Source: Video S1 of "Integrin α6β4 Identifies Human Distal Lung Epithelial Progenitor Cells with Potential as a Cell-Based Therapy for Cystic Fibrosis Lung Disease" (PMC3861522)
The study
The authors sort epithelial cells (E-cadherin positive) from the distal lung of normal human donors by whether they carry integrin α6 on their surface, then compare how the sorted cells behave in culture, with an interest in cell-based therapy for cystic fibrosis.

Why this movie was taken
It follows freshly isolated α6-positive cells embedded in Matrigel, a three-dimensional gel, in small airway growth medium with serum and KGF. It is unlabelled transmitted-light (phase contrast) time-lapse, a single field, with no fluorescent marker. According to the legend of the matching still figure, the cells had been in Matrigel for 2 days before imaging. The printed clock (h:min:s) runs from 00:00:09 to 68:00:09 over 273 frames, which works out at about 15 min per frame; the methods say every 10 min for three days. No scale bar is visible in the frames seen. Overall background brightness differs between the first and last frames.

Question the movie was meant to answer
What do individual α6-positive cells do over about three days in Matrigel, and if any multicellular groups are present, how did they arise?

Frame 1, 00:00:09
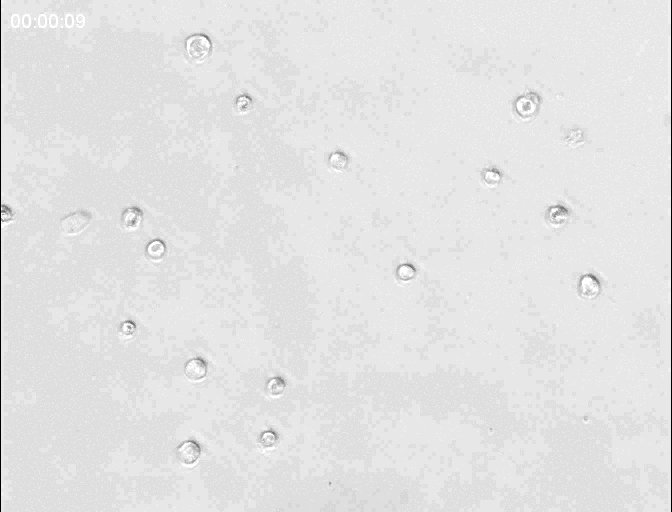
These are epithelial cells from the distal human lung, sorted for E-cadherin, the adhesion protein that joins epithelial neighbours, and for integrin α6, which pairs with β1 or β4 to bind laminin in the basement membrane. Sorting stripped them of both neighbours and membrane. Matrigel, rich in laminin, gives α6 a ligand again, and KGF acts through the epithelial receptor FGFR2b, which in other lung work promotes survival and proliferation. The test is whether a lone cell can rebuild a multicellular group and by which route: repeated division makes a clone, whereas migration and E-cadherin adhesion would make a mixed aggregate. Only tracking can separate these, because both end as a cluster.

Two days into the gel, the population is still almost entirely single cells, about seventeen of them, most separated by several cell diameters. Most are rounded, as expected without a flat surface to spread on, and vary in size and granularity. One cell on the left is elongated and may be starting to move; the upper-right cell with a small attached body could be blebbing or touching a small neighbour. A ragged remnant nearby is probably a dead cell, and some small, dark, granular cells may be failing too. No multicellular colony exists yet, so later groups must form on camera or enter the field.

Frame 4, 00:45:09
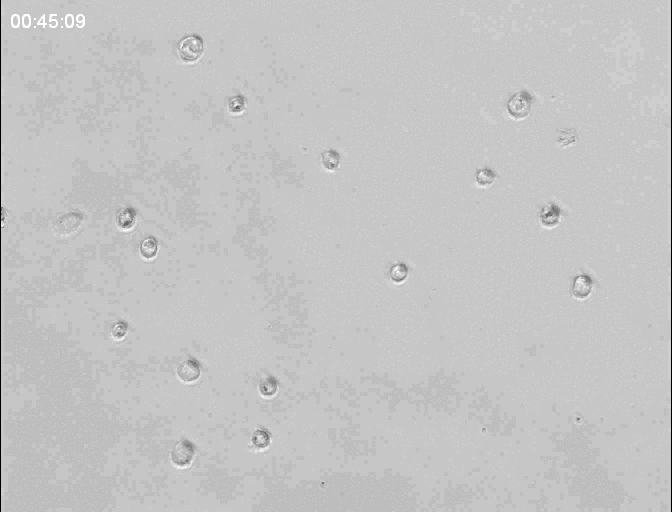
Little has happened: in 45 minutes no cell has divided, joined a neighbour or crossed the gel, and the same seventeen or so single cells remain. All of them shift by nearly the same small amount, which is the field or gel drifting, so later migration has to be judged by changing distances between neighbours. By that test the elongated cell on the left, which I suggested might be starting to move, has not migrated. The lower cell of the close pair beside it ends slightly oval, but the pair has not closed its gap, and focus varies between frames.

This quiet stretch fits cells that are probably still re-entering the cycle after isolation. It is also short, since cultured human airway epithelial cells typically take about a day or more to divide. Being still and round does not separate viable from failing cells, and because rounding is their resting shape here, it cannot announce mitosis either.

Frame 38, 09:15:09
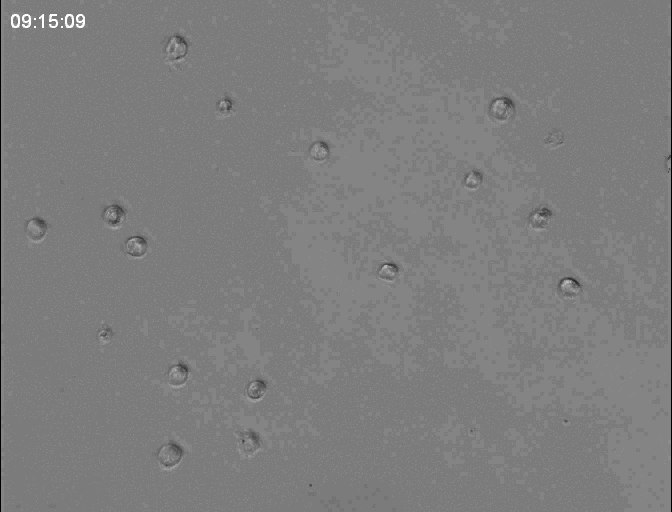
The cells remain solitary, and over these eight and a half hours none visibly divides or joins another. The first real movement has appeared, though. The elongated cell on the left draws in its stretched body between about 02:00 and 04:00 and is round by 02:45, ending roughly half a cell diameter farther from the close pair. It then holds its place for about four hours and creeps a little farther on. My earlier suggestion that it might be starting to move now looks right, only delayed. It was probably pulling on the laminin-rich gel through integrins, perhaps α6, then releasing one end, so part of this shift is retraction of a stretched body and not travel. The upper-central cell shifts by about half a diameter, while the close pair keeps its gap, so proximity alone has not brought E-cadherin contact.

Other cells are diverging in condition. The small granular cell at lower left shrinks and fades, most likely dying. One near the bottom becomes ragged late on, either blebbing or extending protrusions. The body attached to the upper-right cell is no longer visible and leaves no obvious daughter, which favours a bleb, though a focus change could also hide it.

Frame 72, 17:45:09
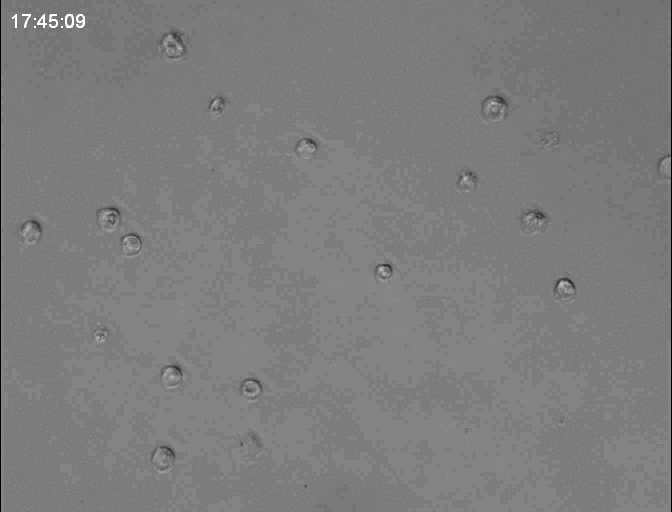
Single cells keep reshaping, but no group is building: nearly 18 hours into imaging, no cell has visibly divided or joined another. The ragged cell near the bottom changes most. It has a textured body and a visible margin at 12:00, loses that outline by about 13:30, and is now broad and faint. Loss of membrane integrity would look like this, but the cell keeps a dark internal spot and a faint angular edge through 14:45 and 16:00, which fits better with a living cell flattening into the gel. Fading alone cannot be scored as death here. The granular cell at lower left stays small and shrunken, and the central cell has become more compact, perhaps condensing under stress.

The survivors mostly hold position once shared drift is removed. The upper-central cell shifts by only about a third of its diameter, and the close pair narrows its gap slightly without clearly making contact. A cell in the right-hand group has a rougher surface, consistent with blebbing. Survivors could still be preparing to divide.

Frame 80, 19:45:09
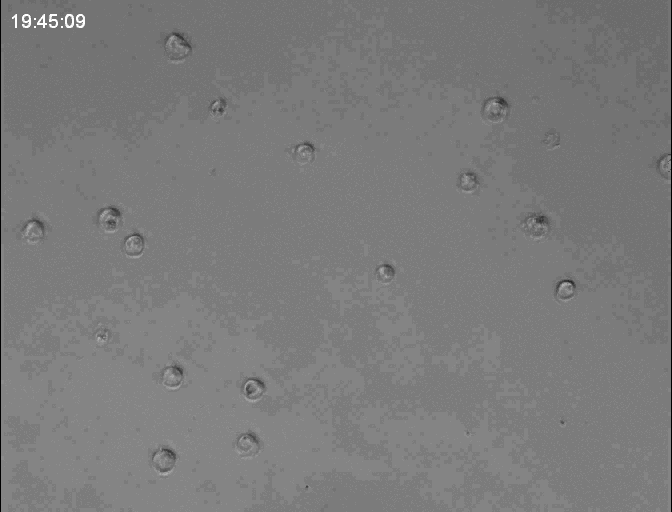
The faint cell near the bottom is most likely alive. Its ragged form persists with fluctuating texture until about 19:00, then by 19:30 it is a rounded body with a continuous edge, still clear at 19:45 in the same place among its neighbours. A ruptured cell could not rebuild its outline. More probably it had spread thinly or extended irregular protrusions into the gel, then its actomyosin cortex contracted and rounded it again. It could also have moved in depth and returned, or another cell could have risen into its place; one focal plane cannot exclude these.

The cell above it is reorganising inside: from about 18:15 it holds a dark, sharply bounded, off-centre compartment, with the rest of the cytoplasm pushed to one side. A vacuole is likely, although a displaced nucleus is possible. The cell at the top also changes outline, becoming lobed and then smoother, which suggests a live, active cortex. By contrast, the small cell just below it looks more compact and granular, possibly failing. No cell has visibly divided, and the close pair still shows a gap, so neither route to a colony has begun.

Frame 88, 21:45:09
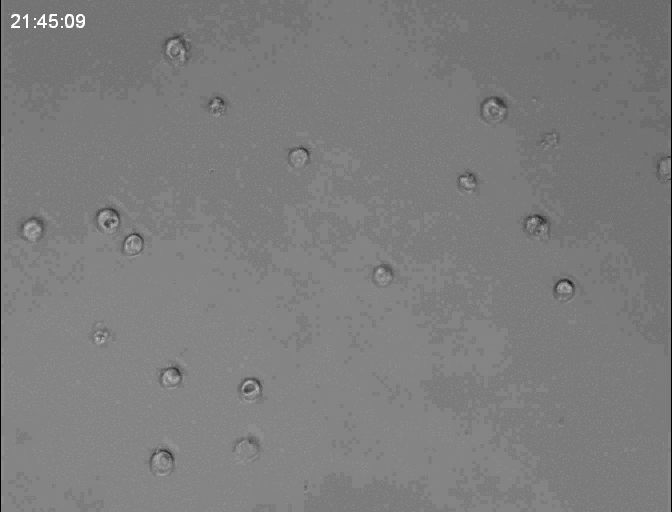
The cells are still single: over these two hours none divides or makes clear contact with a neighbour, so the activity is confined to individual cell surfaces. The bottom cell that had rounded up gradually pales again and is faint by 21:30, while its rounded neighbours stay well defined. That recurrence fits a living cell whose cortex alternately relaxes and contracts, although movement in depth would look similar, so fading alone should not be scored as death here.

The upper-central cell shifts by about a quarter of its diameter relative to its neighbours, probably a brief pull on the gel rather than sustained migration. The close pair keeps its spacing. The cell at the top and the granular one in the right-hand group keep changing texture, consistent with blebbing. The central cell has not shrunk further, which weakens my earlier suggestion that it was condensing under stress. Nearly 22 hours without a division suggests a long lag, but does not show whether any cell is cycling.

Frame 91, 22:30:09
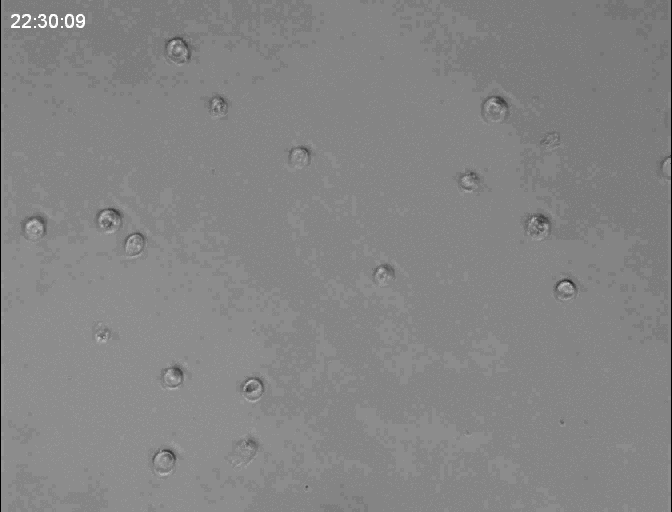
The cells remain single, with no division or new contact in these 45 minutes, and the clearest activity is again the reshaping of individual cells. The bottom cell, pale but still rounded at 21:45, loses its smooth outline by 22:00 and stays ragged and elongated through 22:30. This is its second ragged phase. Because its shape changes along with its contrast, movement in depth alone explains it less well. The cell is probably relaxing its cortex and extending irregular protrusions into the gel, although blebbing remains possible, and only another rounding would show that it is still viable.

The ragged remnant at upper right looks similar but has shown no comparable rounding, so death remains likelier there. The cell at the top elongates briefly and then becomes rounder, and the granular right-hand cell regains a more even outline, both consistent with short-lived cortical activity. The lower cell of the close pair is slightly oval, but the gap persists, so there is no sign of aggregation.

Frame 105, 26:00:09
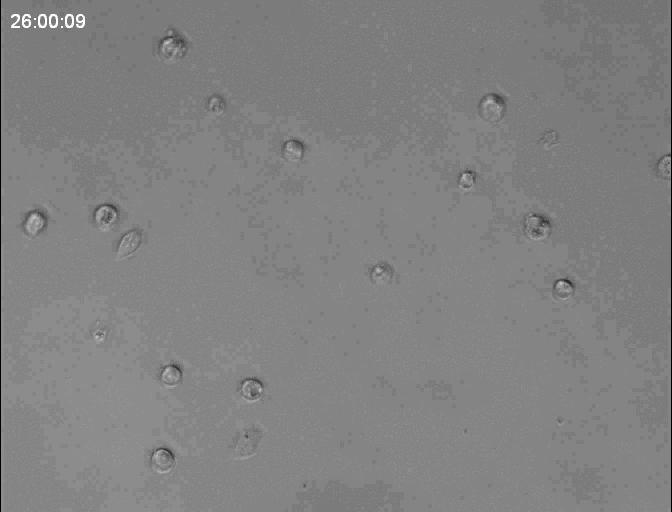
The lower cell of the close pair is polarising. Slightly oval at 22:30, it tapers by 23:45 and keeps stretching into a pointed spindle by 26:00, while its round partner stays put. This steady, one-way change suggests that actin-driven protrusion is pulling on the gel through integrins, possibly α6 binding laminin. The cell has barely moved, so this is polarisation before or without migration. Its long axis runs roughly across the line to its partner and the gap remains, so it is not reaching for contact.

The bottom cell has not rounded again, but its ragged form gains a more continuous, angular outline after 23:00. That supports a living, spread cell over a ghost, and favours protrusion over blebbing. The cell at the top becomes lobed with a small bulge at its edge, probably blebbing, and the upper-central cell shifts by about a quarter of its diameter. No cell divides or joins another, so there is still no colony after 26 hours.

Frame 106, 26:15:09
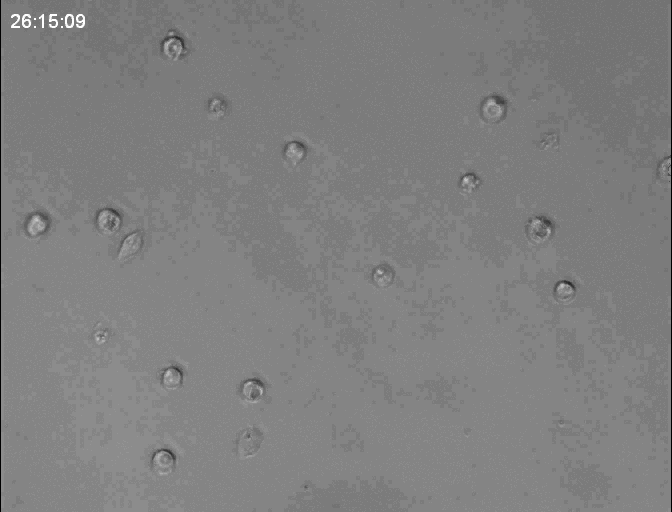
In these 15 minutes the cells stay solitary, with no division or new contact, and the shared small shift is drift. The spindle-shaped cell of the close pair keeps its two pointed ends, so its polarity outlasts a single frame even though it has not set off. Its round partner sits very slightly nearer once drift is removed, but the gap remains, and so small a step is not yet migration.

The finer changes are at cell surfaces. The upper-central cell, which has made small shifts before, again shows a short pointed extension on its lower side. The same projection was present at 25:15 and 25:45 and out of sight at 26:00, so it comes and goes within a quarter of an hour, as a small protrusion probing the gel or a bleb would. The small granular cell left of the right-hand group becomes more lobed, consistent with blebbing, which could mean either active cortex or early death. The bottom cell keeps its angular outline, which continues to favour a living, spread cell.

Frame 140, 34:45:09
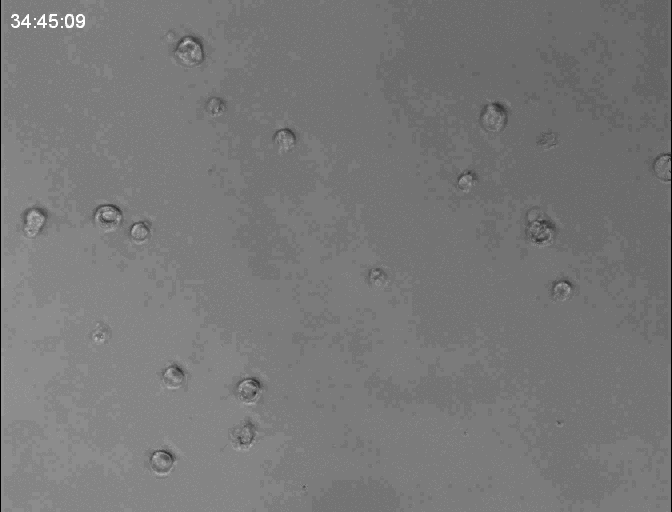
Some cells are now enlarging as well as moving, and all are still solitary objects at nearly 35 hours. The larger cell of the close pair, the top cell, the large granular right-hand cell and the cell above the bottom one are each about a tenth wider than at 26:15 and about a quarter wider than at 09:15, while several small round neighbours keep their size, so this is not focus or brightness. The right-hand cell holds a rounded internal compartment from about 29:00 and throws out pale blebs at 34:15–34:45.

The spindle-shaped cell of the close pair rounds up between 27:45 and 29:00, coming very near its partner, then drifts off again, so near-contact has not produced lasting E-cadherin cohesion. The upper-central cell advances by about two-thirds of its diameter, away from the extension on its lower side, which was therefore more likely a trailing tail. The top cell also moves by over half a diameter, leaving behind a small pale body, probably a shed bleb.

The bottom cell extends toward the cell above it around 29:00, then contracts, again supporting viability. The far-left cell becomes two-lobed from about 29:00, with a clear waist by 31:00. Two daughters pressed together would look like this, as would a constricted single cell.

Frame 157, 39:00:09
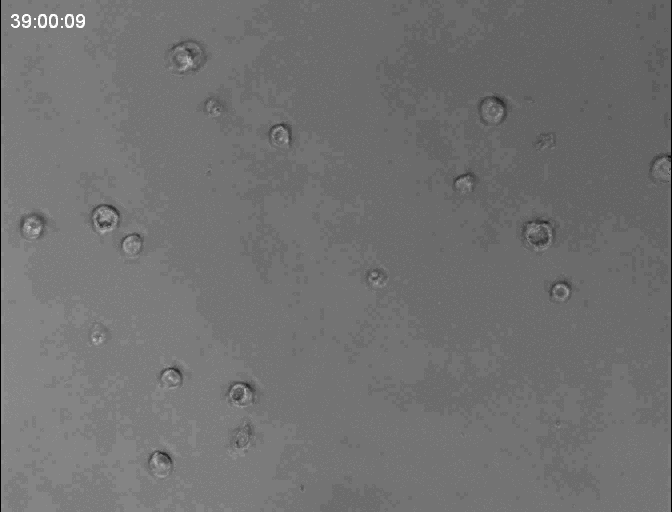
Enlargement continues in a subset of the cells: the top cell, the far-left cell, the large right-hand cell, the larger cell of the close pair and the cell above the bottom one are now about a third wider than at 09:15, while the small round cells have not grown. Growth, swelling or division inside a shared outline would all do this.

The far-left cell loses its waist and becomes one round body by about 37:00. A constricted cell may have relaxed, but two adhering daughters could also have compacted, so division is neither shown nor excluded. The right-hand cell loses its blebs by 35:30 and its internal compartment becomes larger and clearer.

The smaller cell of the close pair travels about half its diameter around its larger partner, mostly by 36:15, keeping almost the same centre-to-centre distance. It stretches into a spindle at 37:00–37:30 and is round again by 38:15, repeating its earlier cycle of protrusion and retraction without E-cadherin capturing the neighbour. The upper-central cell moves on and is now about two diameters from where it began, the longest net migration in the field.

The bottom cell turns thin and faint again, consistent with another spreading phase. No neighbours have merged.

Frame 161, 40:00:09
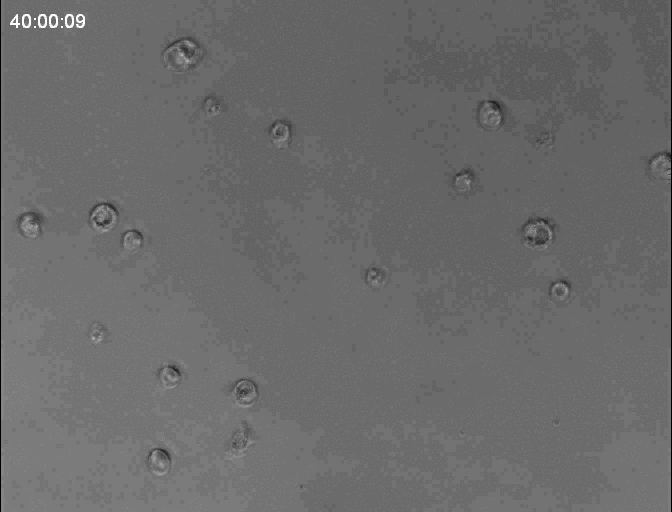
The cells remain solitary over this hour, with no stable new contact, and the smaller cell of the close pair shows how transient its movements are. It becomes oval by 39:15 and swings slightly around its larger partner, then is round again by 40:00 after giving up part of that displacement. This is a faster, weaker version of its earlier stretching cycles, probably brief protrusion and gel traction followed by cortical contraction. The gap persists, so there is still no evidence of E-cadherin cohesion.

The top cell is the one to watch. At 39:30 a bright line crosses its interior and parts a pale rounded domain from another holding a dark patch, although its outline is not pinched. This could be the wall of a vacuole or a boundary between two cells, and phase contrast cannot tell them apart. The upper-central cell now shows a ring around a darker centre, perhaps an early vacuole, and again has a small extension on its lower side. The upper-right cell shifts by up to a quarter of its diameter away from the top of the field. The bottom cell stays thin and ragged but keeps changing outline, which favours a living, spread cell. The nearby remnant at upper right remains a scatter of granules, consistent with death.

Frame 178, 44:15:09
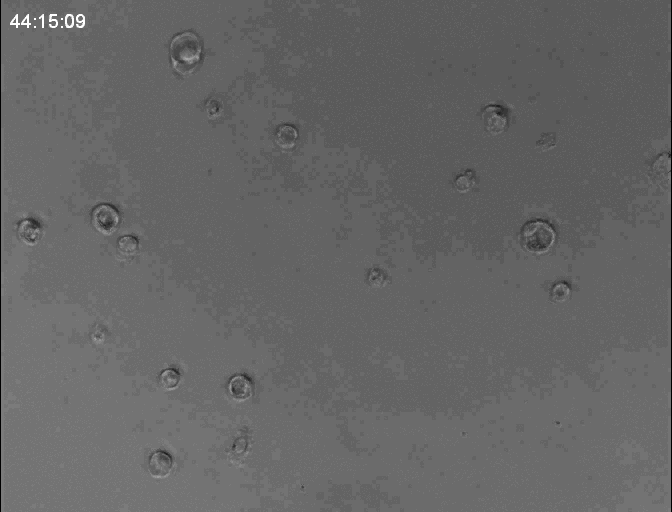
Clear internal compartments are the main development over these four hours. In the large granular cell on the right, a clear round space grows until by 44:00 it fills most of a body that has widened by about a tenth, leaving an even rim; its blebbing has quietened. The upper-central cell develops a smaller version, a ring around a round clear space from about 43:00. In the top cell a bright band splits the interior into two domains at 41:15–41:45 and again at 42:15–43:00, with slight notches where it meets the outline. By 44:15 one large clear compartment sits beside a narrow crescent of cell. Fluid-filled vacuoles would fit all three. So would a lumen, and the band in the top cell could also be two cells pressed together; no separate daughters come apart.

The cell above the faint bottom cell moves about a third of its diameter away from it. The dark bar clear at 42:00–42:45 resembles the off-centre compartment seen in this cell since about 18 hours, which argues against a mitotic plate. The smaller cell of the close pair again swings around its partner without closing the gap. The upper-right remnant is a granular scatter, as before.

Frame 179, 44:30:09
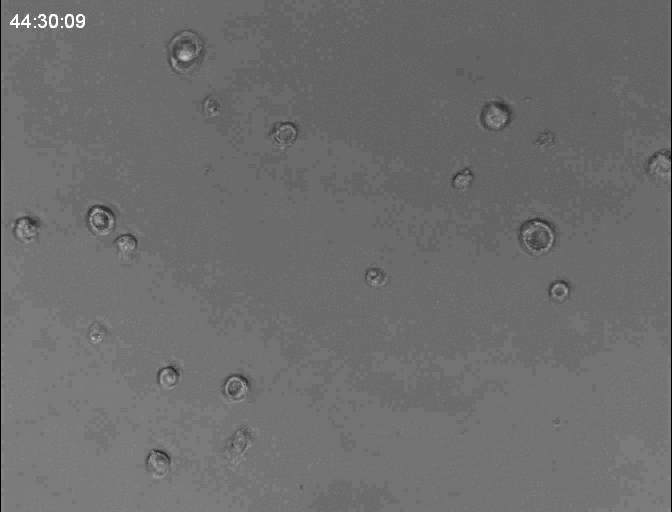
The cells stay single objects, and no separation or new contact appears in these 15 minutes. Several change their internal texture together, with brighter cores and rims in well-separated cells, so a small focus shift explains these fine changes better than a shared cellular response. The size of the large right-hand cell is a different matter: its even rim encloses a body about half as wide again as at the start, reached by a steady increase over many hours, so it is real enlargement and not an effect of this focus step.

The top cell keeps a rounded inner compartment and a thin crescent of cell beside it, with the bright zone between them now more compact. A vacuole, or a second rounded cell seen at another depth, remains possible. The larger cell of the close pair shifts slightly around its partner without changing their spacing, so there is no sign of E-cadherin pulling them together. The bottom cell stays ragged and now tapers at its lower end, consistent with protrusion into the gel, while the upper-central cell keeps its ring-like clear centre.

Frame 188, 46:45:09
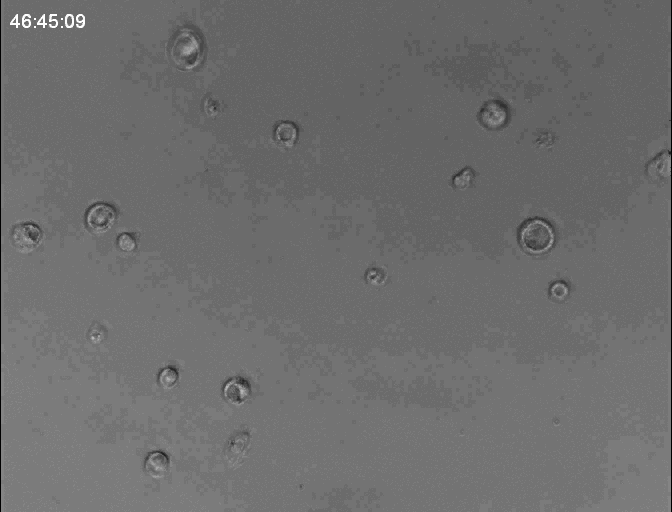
The large right-hand cell has become ring-like: by 46:00–46:45 an even, bright rim encloses a smooth interior that fills nearly the whole body. A hollow sphere would look like this, whether one cell stretched around a vacuole or several cells around a lumen. The upper-central cell shows the same ring on a smaller scale, and the larger cell of the close pair has a rim around a rounded core. None formed by neighbours meeting, because each has been one isolated object throughout.

The far-left cell shifts by about a third of its diameter away from the top of the field, mostly by 46:00, while its outline becomes broader and rounder. It was probably pulling briefly on the gel through integrins. The dark patch now inside it could be an early vacuole or a fold. The top cell stays oval with a bright zone between two clear areas. The dark compartment in the cell above the bottom one keeps changing, yet that cell remains whole. The close pair keeps its gap, again without E-cadherin cohesion. The bottom cell's ragged edge becomes a smoother, tapered outline, which supports a living, spread cell. The cell at the right edge becomes more angular, possibly starting to protrude.

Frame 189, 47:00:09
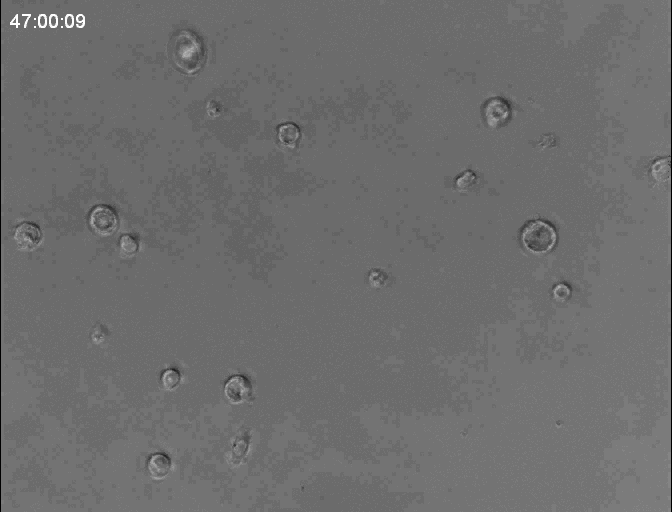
The cells are still single objects, and these 15 minutes bring only reshaping within them, with no separation or new junction. In the far-left cell the compact dark patch narrows to a curved streak inside a granular, rounder body. So quick a change of form suits a deformable compartment or a surface fold better than a fixed plate between daughters, although one focal plane cannot settle it. The cell above the bottom one now has a paler, interrupted margin on its right side but remains whole, so this is probably a small bleb or protrusion and not a cleavage furrow.

The ring-like right-hand and upper-central cells keep their rims and clear interiors, so these are lasting structures. The bottom cell goes from a smooth taper back to a narrower body with ragged ends, consistent with continued protrusion into the gel. Its smoother edge last time was not a lasting change. The close pair keeps its spacing, with no sign of E-cadherin cohesion. Several rims and cores change slightly together, so focus may account for some of the finer texture.

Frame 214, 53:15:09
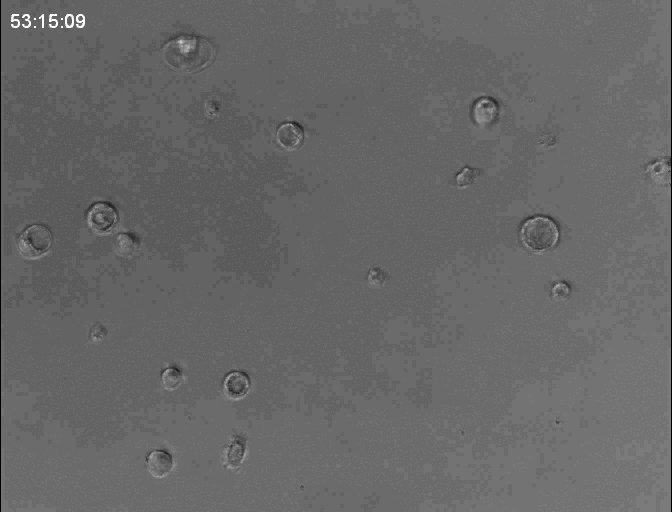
Fluid-like compartments now drive most of the enlargement. The far-left cell broadens between 49:00 and 50:00; a smooth, clear, round compartment is visible from 49:45, and by 51:15 it has pushed the granular cytoplasm into a crescent, where it stays to 53:15. A fluid-filled vacuole is likeliest for a single cell, perhaps by macropinocytosis, while a lumen would mean more than one cell is present. The upper-central cell has widened by about a fifth since 47:00 as its clear centre expands, and the ring-like right-hand body by about a tenth. The upper-right cell is also slightly larger.

The top body turns from upright oval to a wide, thin-edged one after 51:15. At 52:30 it has two rounded lobes with a notch between them, and at 53:00 a wall divides the clear space. Two cells, or two vacuoles, could produce this.

The upper-right cell moves about a third of its diameter, leftward of its neighbours. The smaller cell of the close pair sends out a brief process at 48:00, pointing away from its partner, then becomes ragged without joining it. The cell above the bottom one regains a smooth margin. The right-edge cell is studded with small vesicles at 49:45 and then shows pointed extensions, which may be blebs or protrusions gripping the gel.

